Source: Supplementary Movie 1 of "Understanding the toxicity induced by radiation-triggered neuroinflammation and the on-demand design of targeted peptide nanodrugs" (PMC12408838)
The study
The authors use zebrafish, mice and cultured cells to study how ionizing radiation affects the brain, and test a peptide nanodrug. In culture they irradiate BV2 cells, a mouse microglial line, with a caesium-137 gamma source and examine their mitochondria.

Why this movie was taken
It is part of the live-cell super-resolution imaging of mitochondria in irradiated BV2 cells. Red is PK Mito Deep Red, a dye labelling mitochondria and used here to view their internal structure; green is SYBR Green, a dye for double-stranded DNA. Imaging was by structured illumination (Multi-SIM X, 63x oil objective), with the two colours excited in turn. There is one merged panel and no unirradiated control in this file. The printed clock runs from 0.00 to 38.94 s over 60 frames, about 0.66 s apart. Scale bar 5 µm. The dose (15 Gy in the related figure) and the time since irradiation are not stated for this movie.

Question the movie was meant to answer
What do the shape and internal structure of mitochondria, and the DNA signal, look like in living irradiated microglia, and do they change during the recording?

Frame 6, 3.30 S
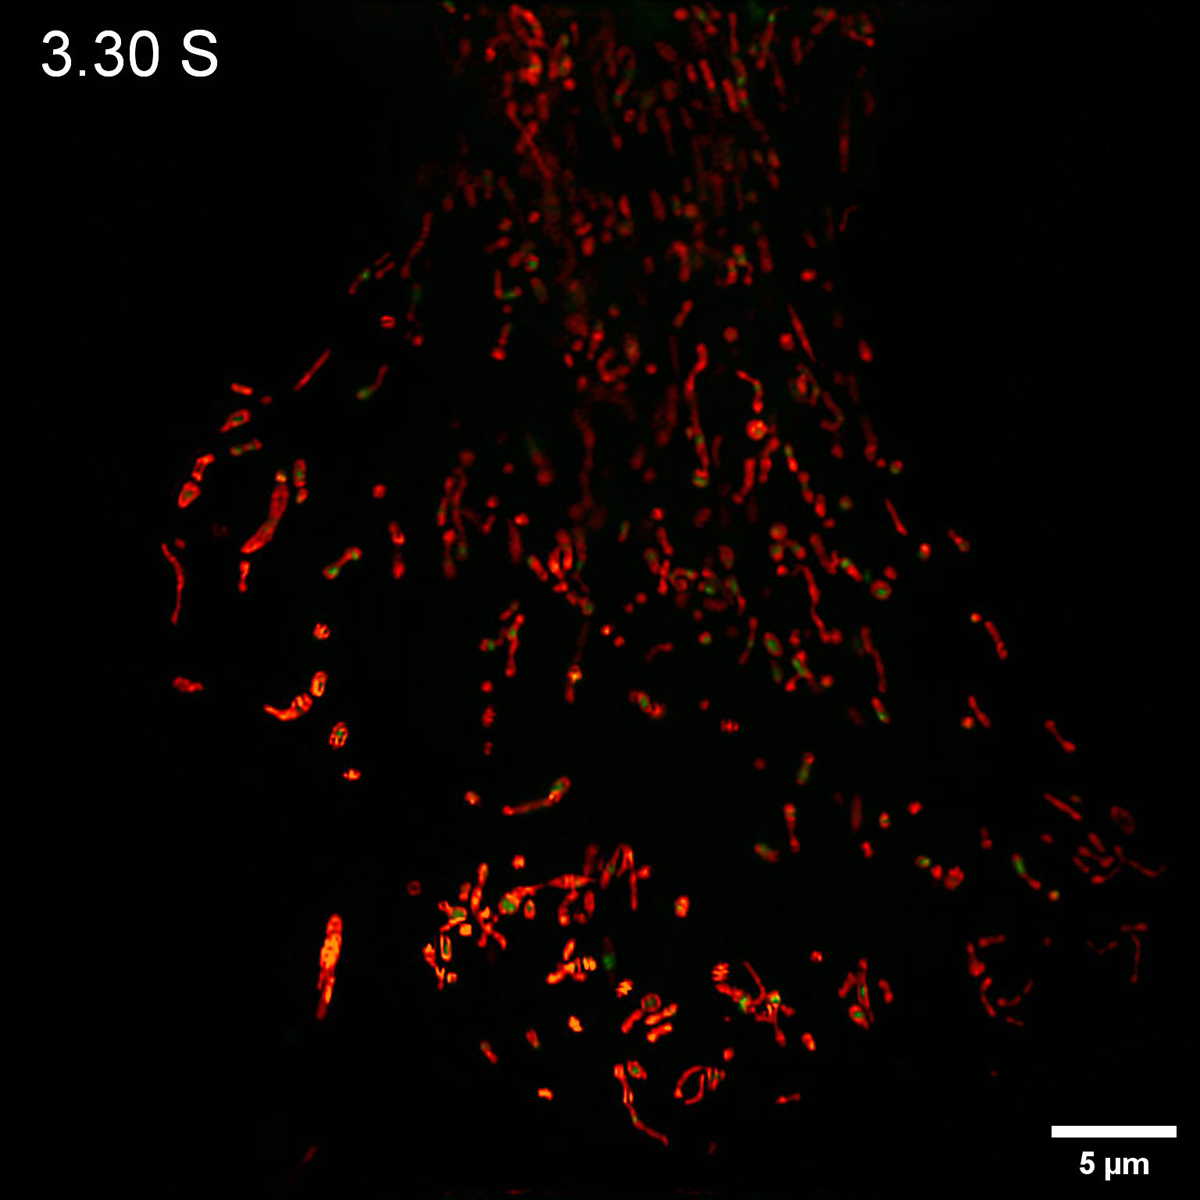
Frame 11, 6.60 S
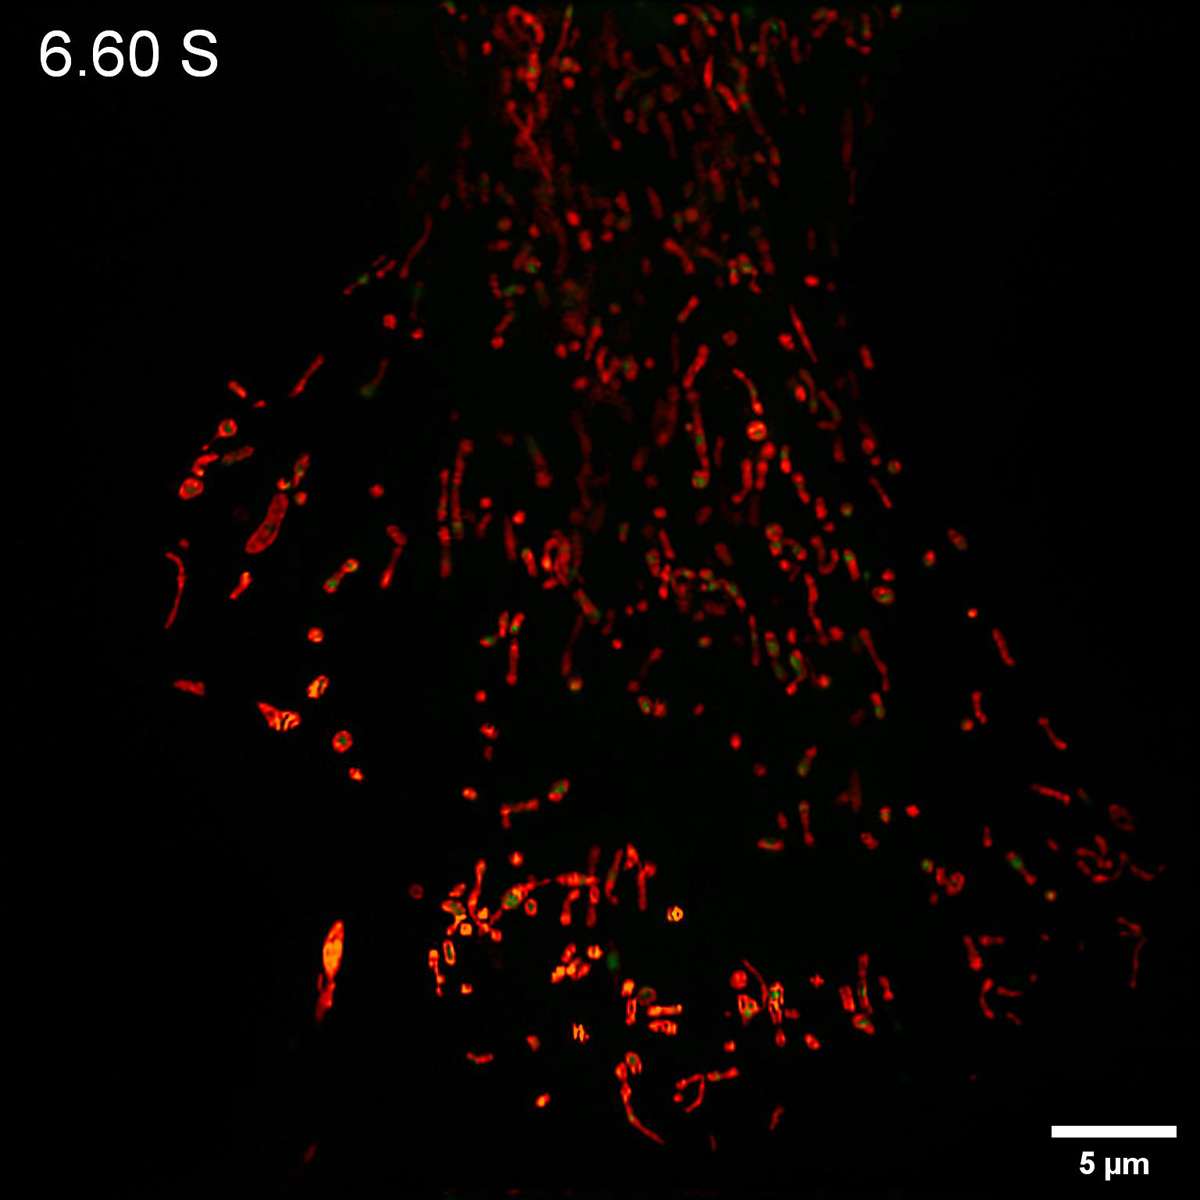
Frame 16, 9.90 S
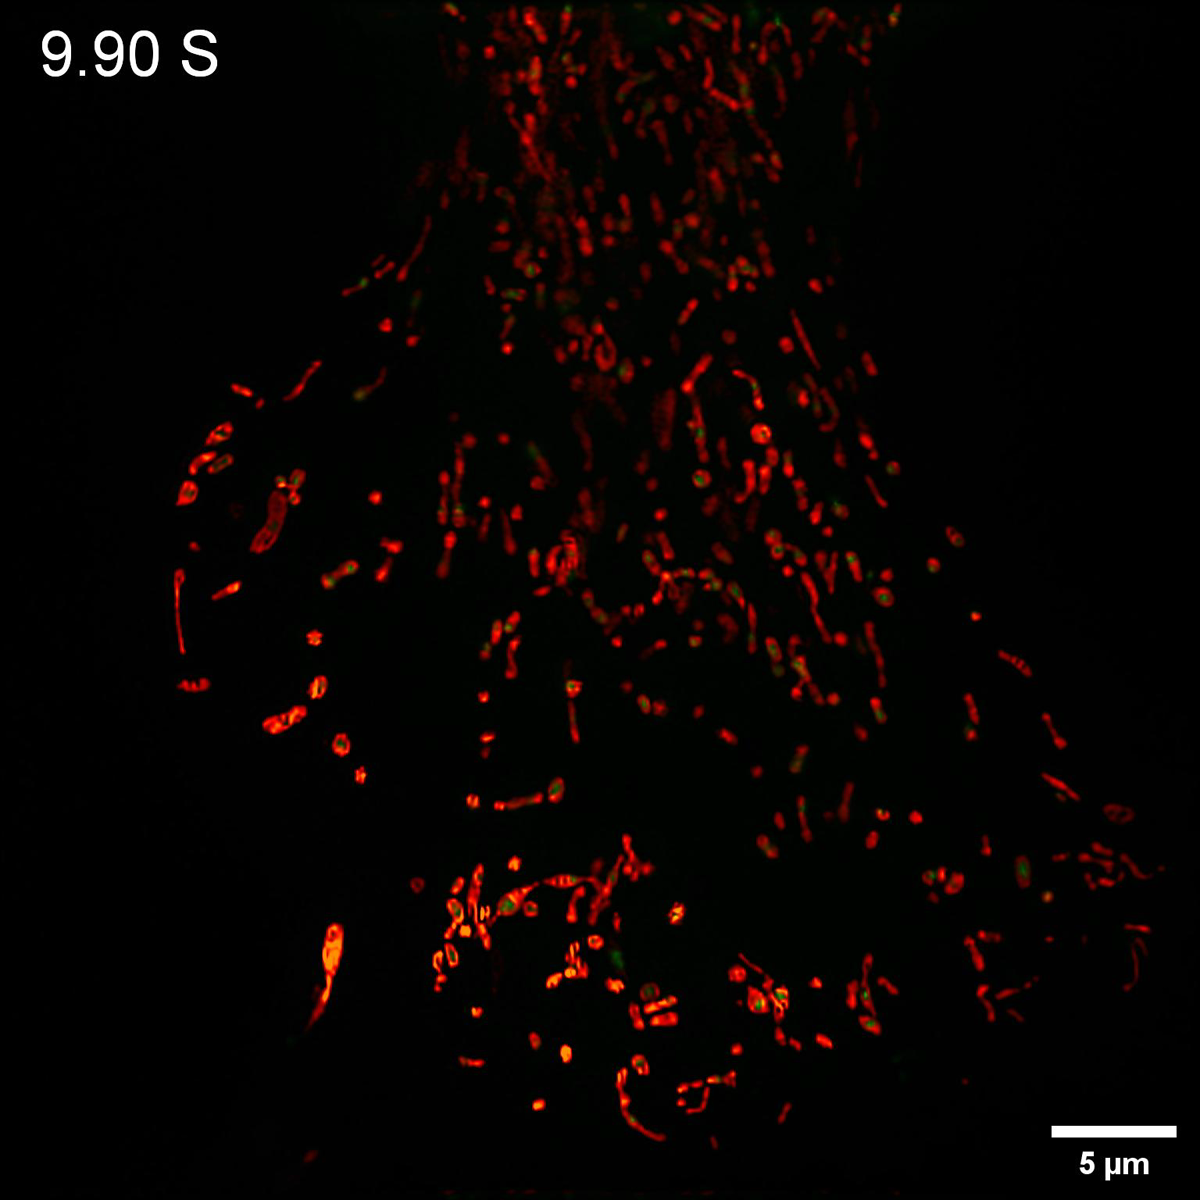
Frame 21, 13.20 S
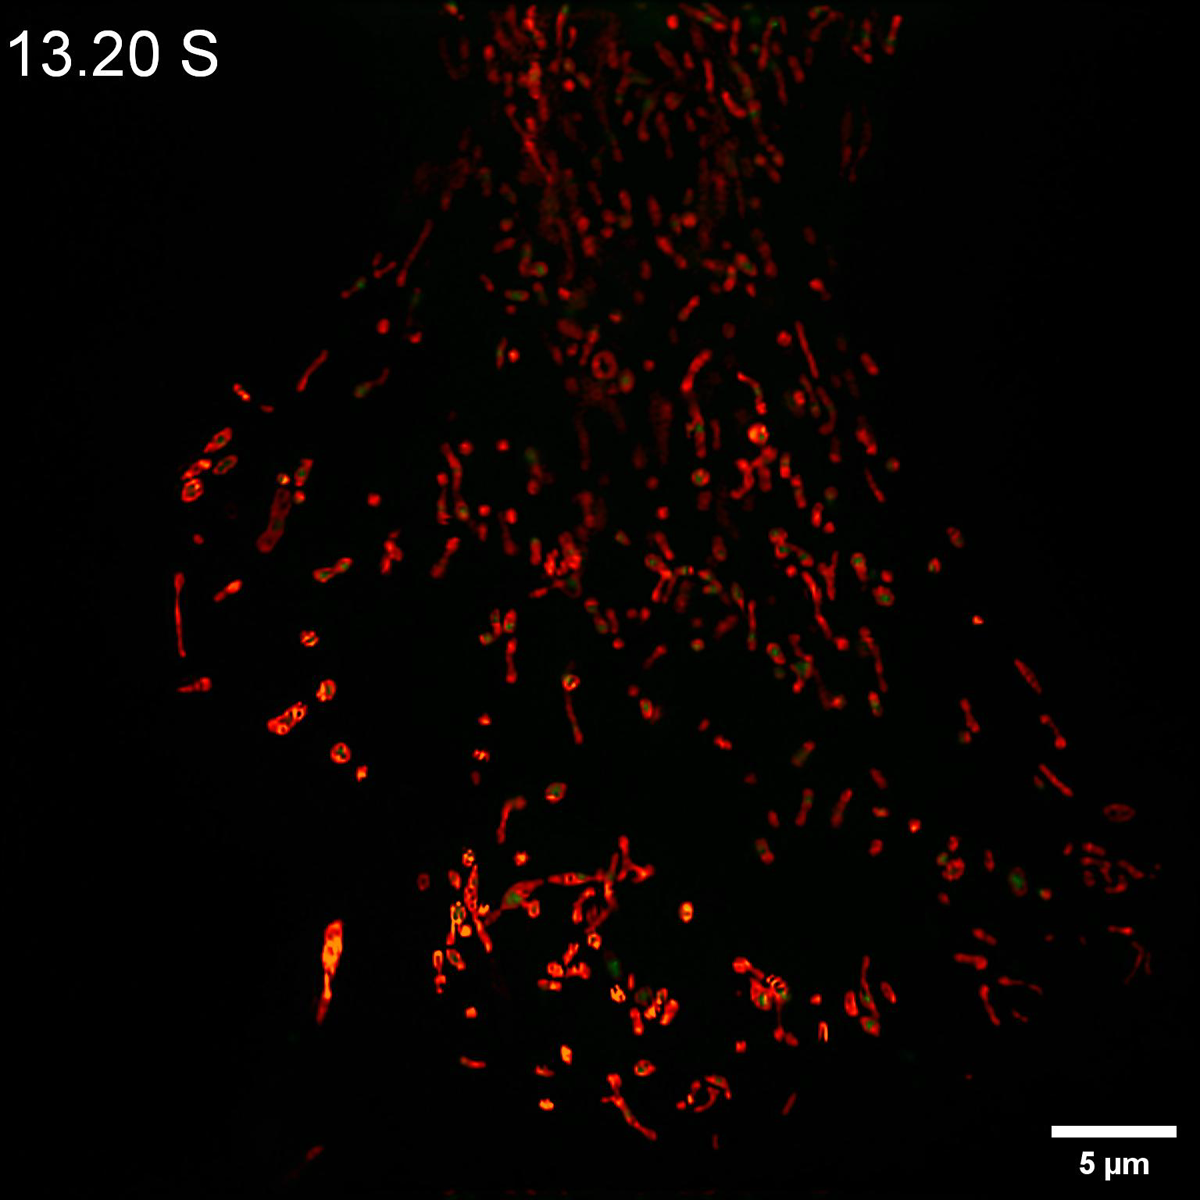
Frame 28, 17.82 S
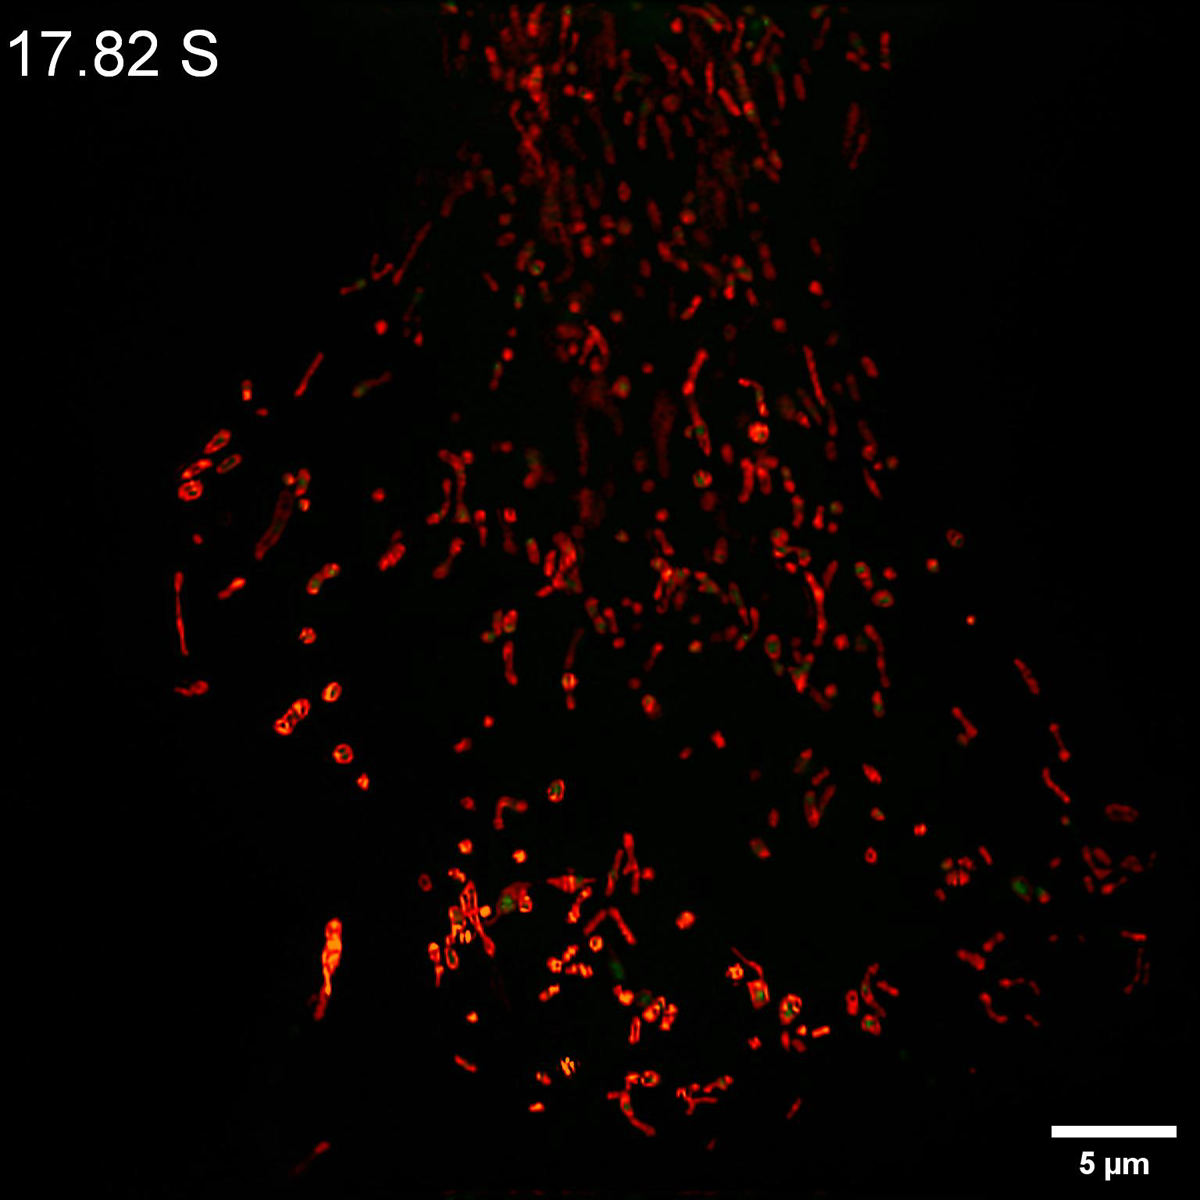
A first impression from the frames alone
One thin tubule swells within seconds, then loses its PK Mito signal over about 15 s while close neighbours stay sharp. Frames: the tubule roughly doubles its width between about 2.6 and 5.3 s while shortening slightly, its interior pales, and only a weak outline is left by about 20 s. Mitochondria nearby stay narrow and bright, so focus drift or field-wide bleaching does not explain it. Established: PK Mito dyes accumulate with inner-membrane potential, and a permeable inner membrane lets the matrix take up water. Inference: the swelling comes before most of the dye loss, which suggests matrix expansion first and gradual loss of potential or dye second, inside one organelle. That order is unusual to catch and could separate permeability transition from simple photodepolarisation, where dye loss would come first.

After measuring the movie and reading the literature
One mitochondrion balloons, then slowly loses its dye
In an irradiated microglial cell filmed live, one thin mitochondrion doubled its width in about three seconds while keeping its membrane dye, then lost the dye over the next half minute while a bead just below it stayed bright; most other mitochondria that faded did not clearly widen first.

First, what cannot be tested: there is no unirradiated movie, light dose, independent potential dye or pore inhibitor, so neither radiation nor imaging light is established as the cause.

The first reader's event is real in one tubule. It is about 330 nm wide until 2 s and about 690 nm at 5.3 s, while shortening from 3.7 to 2.9 um. Its total red signal does not fall during this step (159 +/- 6, then 166 +/- 4). Allowing for clipped pixels, the after/before ratio is 0.99-1.07. The interior pales because the same dye fills a wider body. The total then drops with a time constant near 12 s. The bead just below and a long nearby tubule keep their signal, although two flank mitochondria decline slowly; whole-field red is flat. Drift, bleaching and display scaling do not explain it.

How general is it? A dumbbell-shaped mitochondrion in the same cell enlarges with only 6% red loss, then fades while its DNA signal stays, so it remained in focus. One in Movie S2 widens and then fades, but folds midway and ends at 68% of its starting signal. A wider census weakens the pattern: among 188 clean tracks in two movies, 12 lost over 40% of their dye, and only 5 of 12 enlarged first; 48 of the 176 that kept their dye also enlarged. Swelling before dye loss is therefore something that happens, not a rule. Some faders may have left focus.

The meaning is weaker than the first reader claimed. What is seen is swelling before DYE loss. A sister dye, PK Mito Orange, leaves only partly and slowly after an uncoupler, so potential may have fallen at or before swelling. Calcium overload gives depolarisation first; valinomycin gives swelling first. The order cannot separate permeability transition from photodepolarisation.

The nearest known result is light-induced swelling and dye loss in live SIM (PMC8161535), also seen with photo-oxidation. I put imaging light as main trigger at about 55%, against about 30% for radiation-driven permeability transition; PK Mito's low phototoxicity and the early onset keep this open.

The paper cites this movie for crista collapse and infers pore opening. Figs 5 and 7 and the supplement show stills, endpoint measures and captions only, and area is lower after irradiation. What remains new is the timing in one organelle, plus a caution: some mitochondria change during the recording, so the collapse seen may partly arise under the microscope.

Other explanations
1) Permeability transition from gamma damage without imaging light (about 30%): the paper infers pore opening and shows swollen mitochondria by TEM; against: no control movie, no inhibitor on these events. 2) K+ influx or other swelling with potential kept at first (about 10%): valinomycin gives swelling before TMRM loss; untested here. 3) Flattening into a ribbon (under 10%): constant-membrane flattening allows about 1.57-fold width, about 2-fold seen; shortening makes this margin smaller, and it does not explain the later fade. 4) Focus exit (under 5% for this tubule, dumbbell keeps its green signal): but likely for some of the 12 faders in the census, several of which faded without enlarging. 5) Bleaching alone (under 5%): adjacent bead and left tubule stable. 6) Reconstruction or display artefact (under 5%): smooth, local, many frames; clip bound 0.99-1.07.

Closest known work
Nearest: PMC8161535 (opened, passages): live SIM, light causes rapid mitochondrial swelling, crista loss, rounding, with dye loss; PK Mito reduces it. Same: swelling and dye loss under SIM. Differs: widths and field intensities over many frames, no single-organelle order in passages read, not irradiated. Left as new: only the timing in one tubule (about 3 s swelling with dye conserved, then tau about 12 s). Others opened: PMC9907107 (PK Mito Orange released only partly and slowly by FCCP); PMC10691360 (photo-oxidation, swelling and shortening at about 50-75 s); PMC9647522 (single mitochondria, calcium: depolarisation about 150 s before permeabilisation, the reverse order for potential); PMC13192729 (valinomycin swelling precedes TMRM loss); PMC5404225 (ion microbeam, near-instant TMRE loss); PMC6143240 (SYBR Gold depends on potential); PMC6856616 (light-induced TMRE flicker and loss); PMC7382495 (width and intensity change with STED power).

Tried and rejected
A 'stereotyped two-step failure' was my earlier reading and is withdrawn: 7 of 12 automated dye-losers did not enlarge first, and 48 of 176 non-losers enlarged. Some of the 7 were already large or may have left focus, which this test cannot resolve. Threshold segmentation of the tubule merged with the upper bead after f13; profile used instead. Fixed-position census (85 of 763, 13 of 216) mostly caught organelles moving away. An S2 ring at (339,884) lost red (43 to 30 by f16) with little widening before tracking failed: against generality. Green DNA spot in the tubule fell 58 to 24 at swelling, but saturated red spills into green; not claimed. Two neighbour tracks failed.

